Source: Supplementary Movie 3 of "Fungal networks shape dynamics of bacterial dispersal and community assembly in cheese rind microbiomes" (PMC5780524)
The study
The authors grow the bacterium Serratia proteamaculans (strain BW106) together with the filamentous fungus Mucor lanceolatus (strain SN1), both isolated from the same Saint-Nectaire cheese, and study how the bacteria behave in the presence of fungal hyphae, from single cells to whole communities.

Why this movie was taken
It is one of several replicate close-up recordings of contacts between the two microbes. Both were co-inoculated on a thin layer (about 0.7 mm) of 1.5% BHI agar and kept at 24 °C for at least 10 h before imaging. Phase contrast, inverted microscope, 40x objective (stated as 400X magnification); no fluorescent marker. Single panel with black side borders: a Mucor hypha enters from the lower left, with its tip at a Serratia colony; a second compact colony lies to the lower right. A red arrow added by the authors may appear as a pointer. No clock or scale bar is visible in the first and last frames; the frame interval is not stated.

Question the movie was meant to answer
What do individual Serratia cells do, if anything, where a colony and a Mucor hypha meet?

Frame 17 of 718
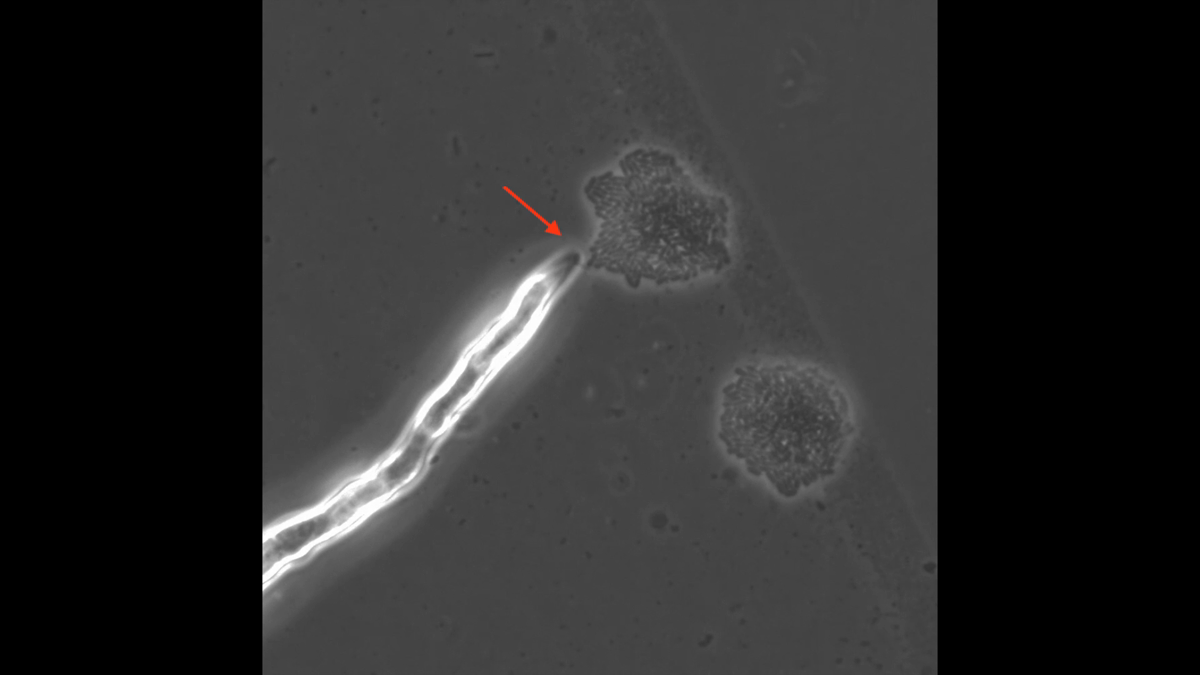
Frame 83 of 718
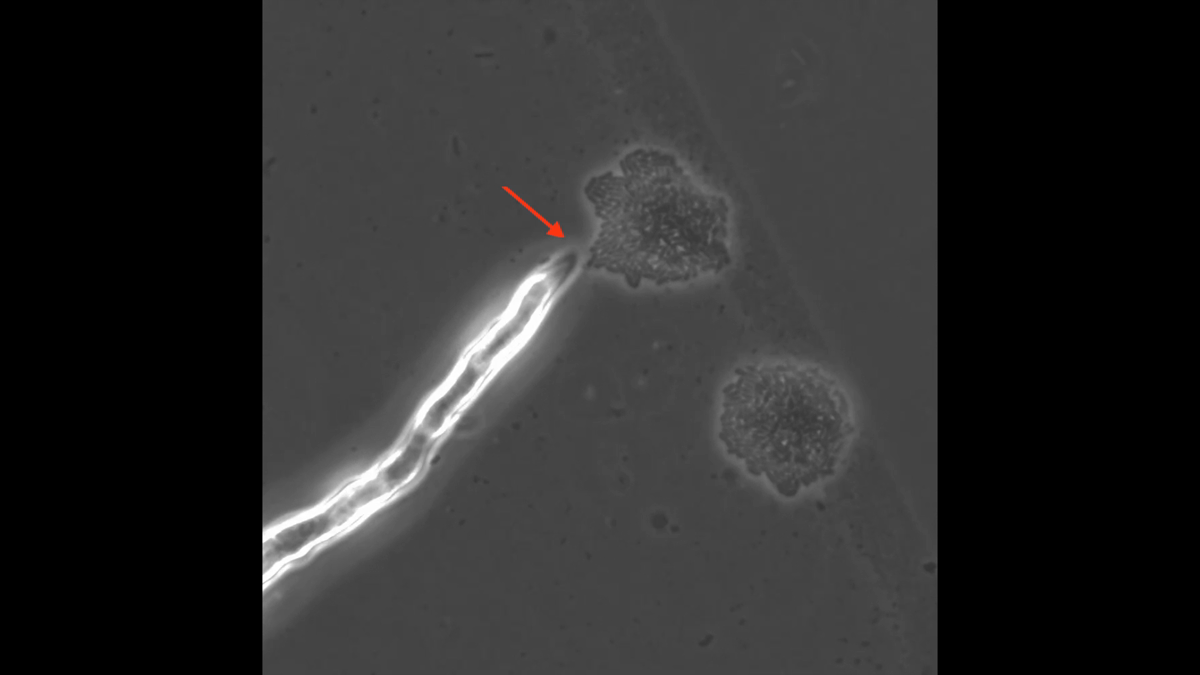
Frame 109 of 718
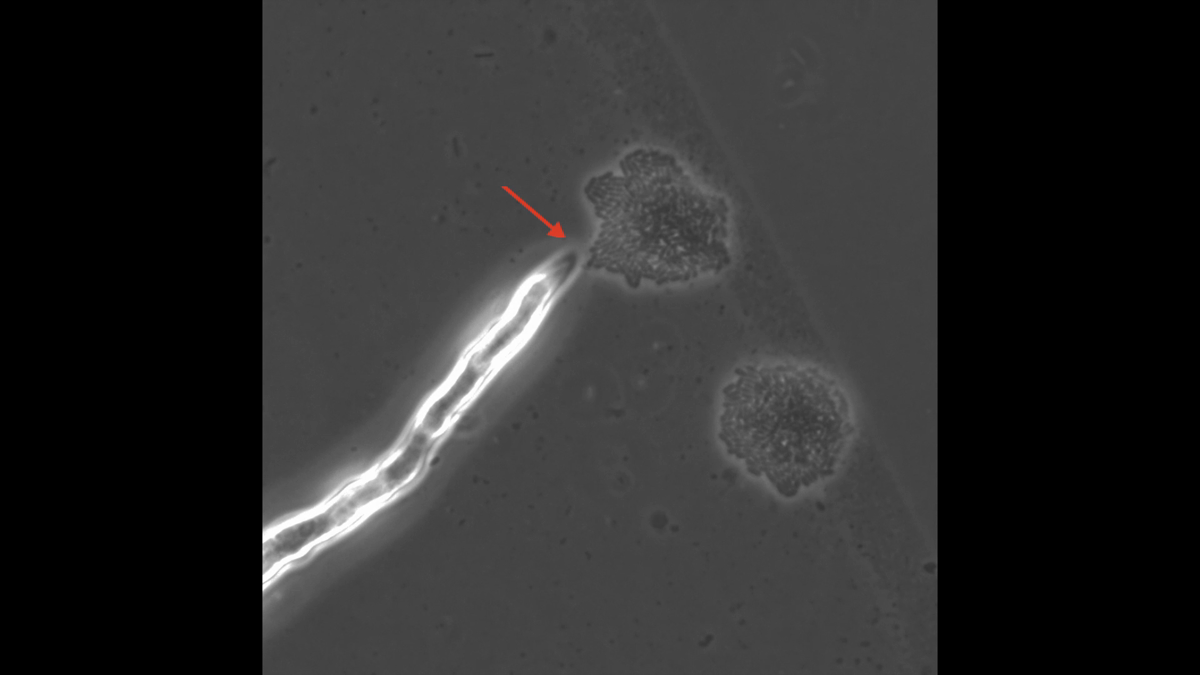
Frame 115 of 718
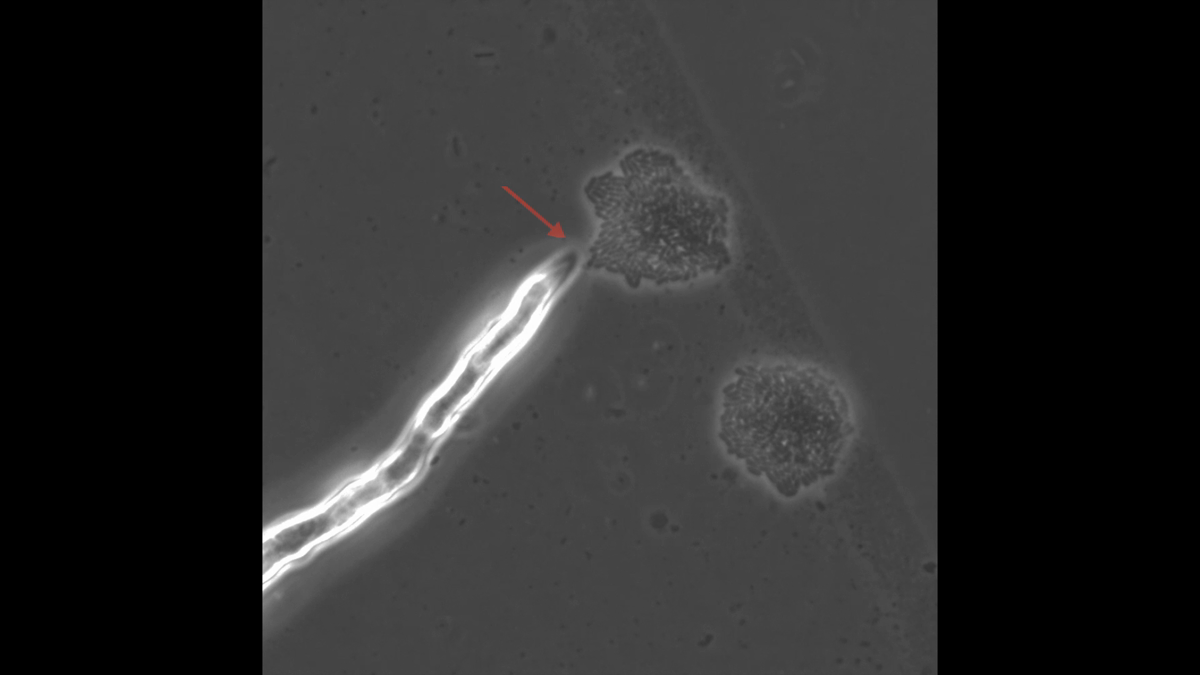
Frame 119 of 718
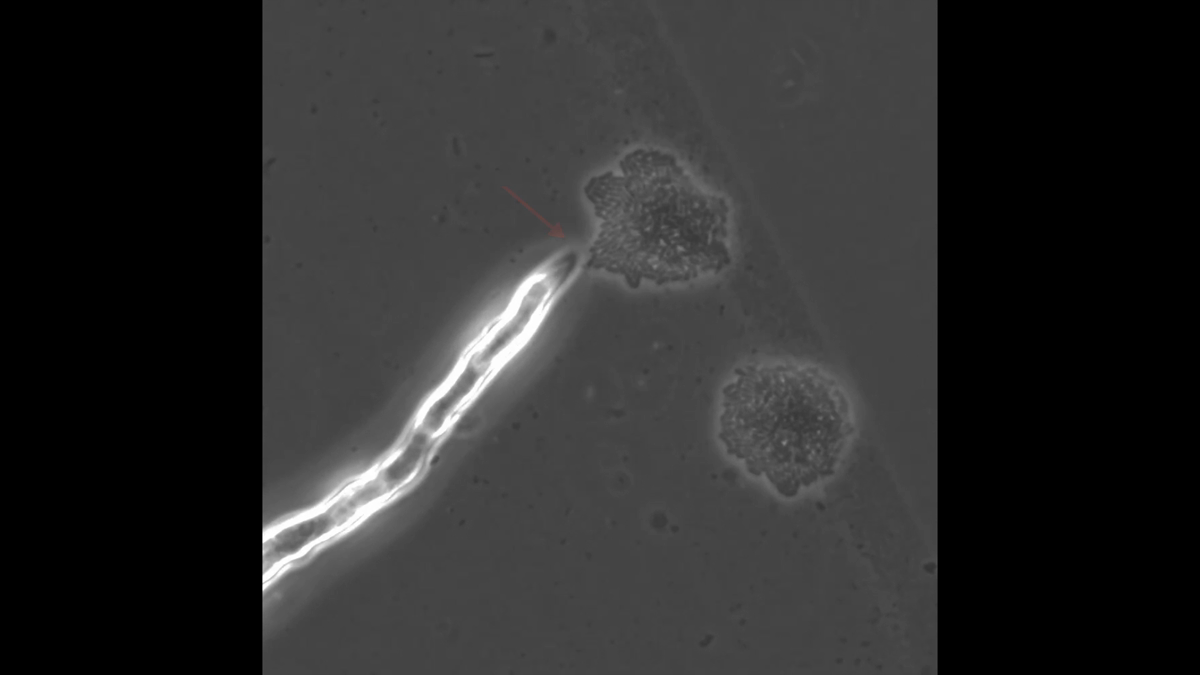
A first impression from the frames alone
The bacterium changes sides of the hypha only at the tip, as if two channels were joined by one turnaround. Seen: one rod starts on the flank facing the second colony (frames 5-17) and rounds the apex to the opposite flank by 83. It makes the long trip out and back on that flank (to 371), returns to the apex, and takes a shorter trip on the first flank (about 532-614). It goes round again by 655-676 and is back on the first flank at 717. Every identified change of side is at the tip, none along the shaft, although the long trip passes about 29 cell lengths of wall. Inference: swimmable liquid may lie in two separate wedges where the curved wall meets the agar, with the hyphal crown too dry or too thin to cross. The tip would then connect two one-cell-wide lanes and set how bacteria are routed through a mycelium.

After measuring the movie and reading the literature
Lone bacterium switches hypha sides only at tip
One Serratia cell swimming in the water along one fungal thread changed sides four times, each time at the thread's tip, but the cause is untested, and in another movie of the study at least two bacteria appear to cross a shaft, so this cannot be called a general traffic rule.

What could not be tested comes first. The proposed model needs the height of the water film over the hypha, and these phase-contrast movies do not give it. It also needs many cells; Movie 3 has one. The available check in another movie came out against a general rule.

The movement itself is real. A Mucor hypha on agar carries a skin of water in which one Serratia cell swims. After straightening the hypha and removing its static image, the cell makes one clean trace. It starts on the flank facing the second colony, darts back once at frame 33 and reaches the other flank by about frame 49. It runs out to about 328 px from the tip and back (frames 75-377), with signal on that flank in 152 of 152 stored frames and none on the opposite one. It dithers at the apex for about 145 frames, leaves on the first flank, turns back at 92 px, and rounds the tip twice more by frame 703 (images). That is 4 of 4 net side changes at the tip. In the short trip the middle band also gave signal in 14 of 46 frames, which I read as the edge of the same cell. A faint, defocused cell on the crown was not simulated; in-focus test cells were recovered at a quarter of normal contrast.

The meaning is modest. A swimmer that follows the wet foot of the wall must change sides at the end, because the outline is one continuous U. A dry crown would give the same path, and so would a wet one that the cell does not visit. About 45% of the movie was spent near the tip.

In Movie 2, two of two cells keep to one flank and neither rounds a tip, which is uninformative. In Movie 1 one clear hyphal segment lets us see through the shaft. At least two rods appear to enter the outline at one wall and emerge beyond the other, and kymographs show oblique traces across it. This is judged by eye, swimming inside a dead hypha is a weaker alternative, and a second clear segment showed few objects. It argues against generality in crowded networks, not against a local effect on sparse new hyphae.

The source paper reports swimming in the liquid layer and shows stills of what appears to be this contact, without analysing sides or tips. Device papers describe film-confined cells and hypha-like menisci. What is left as new is a description of one cell. A dye-labelled film imaged in 3D on isolated hyphae, with many tracked cells, would decide.

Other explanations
1. Dry crown with two wedges joined only at the tip, limited to sparse, freshly arrived hyphae (about 13%). For: 4 of 4 changes at the tip, 0 on the shaft; few objects inside the second clear segment in Movie 1. Against: one cell, correlated events, no film height measured, Movie 1 crossings.
2. Chance or sampling (about 10%). The cell spent about 45% of the movie near the tip, so 4 of 4 has a probability of about 0.04 if changes were independent, which they are not. Movie 2 supplies no changes at all.
3. Missed crossings in the bright halo (below 5%). Flank pixels are 19-23% saturated, but signal is present in every stored frame of both trips.
4. Attraction to the tip by exudates or trapping between tip and colony. The ~145-frame dwell fits; not testable here and compatible with the best explanation.
5. For Movie 1: cells inside a dead hypha rather than over or under it (about 20%). Against: rods straddle the wall and appear on both sides.

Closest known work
Nearest: PMC5780524 (opened in passages, the source): same cells swimming in the liquid layer along hyphae. Left as new: only the description of side changes and apex dwell for one cell.
PMC13637486 (opened in passages): P. putida on Pythium hyphae with dye-labelled liquid, bacteria exclusively inside liquid films in 26 of 26 observations; same confinement to film, on patches rather than flanks; no tip turnaround in the passages returned.
PMC9476585 (opened in passages): printed device reproducing the meniscus beside a hypha, motile cells disperse in it; same geometry idea, no hyphal tip.
PMC4876399 (search result only): sperm following corners in microchannels; same class of boundary-following, different cell.
PMC7214458 (search result only): E. coli in narrow channels; related confinement physics.

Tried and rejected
A global median background left apparent gaps mid-shaft; a local temporal median closed them. In Movie 2 the 'mid' signal comes from an axis offset or from a cell on the bright wall, not from a crossing. Moving dark grains over opaque green hyphae in Movie 1 were not used, because cytoplasm moves too. The 267/280 count is not a count of crossings. The automatic wall positions in a check picked up neighbouring structures, so walls were judged from the images. No micrometre speed: this movie has no stated frame interval or scale bar.

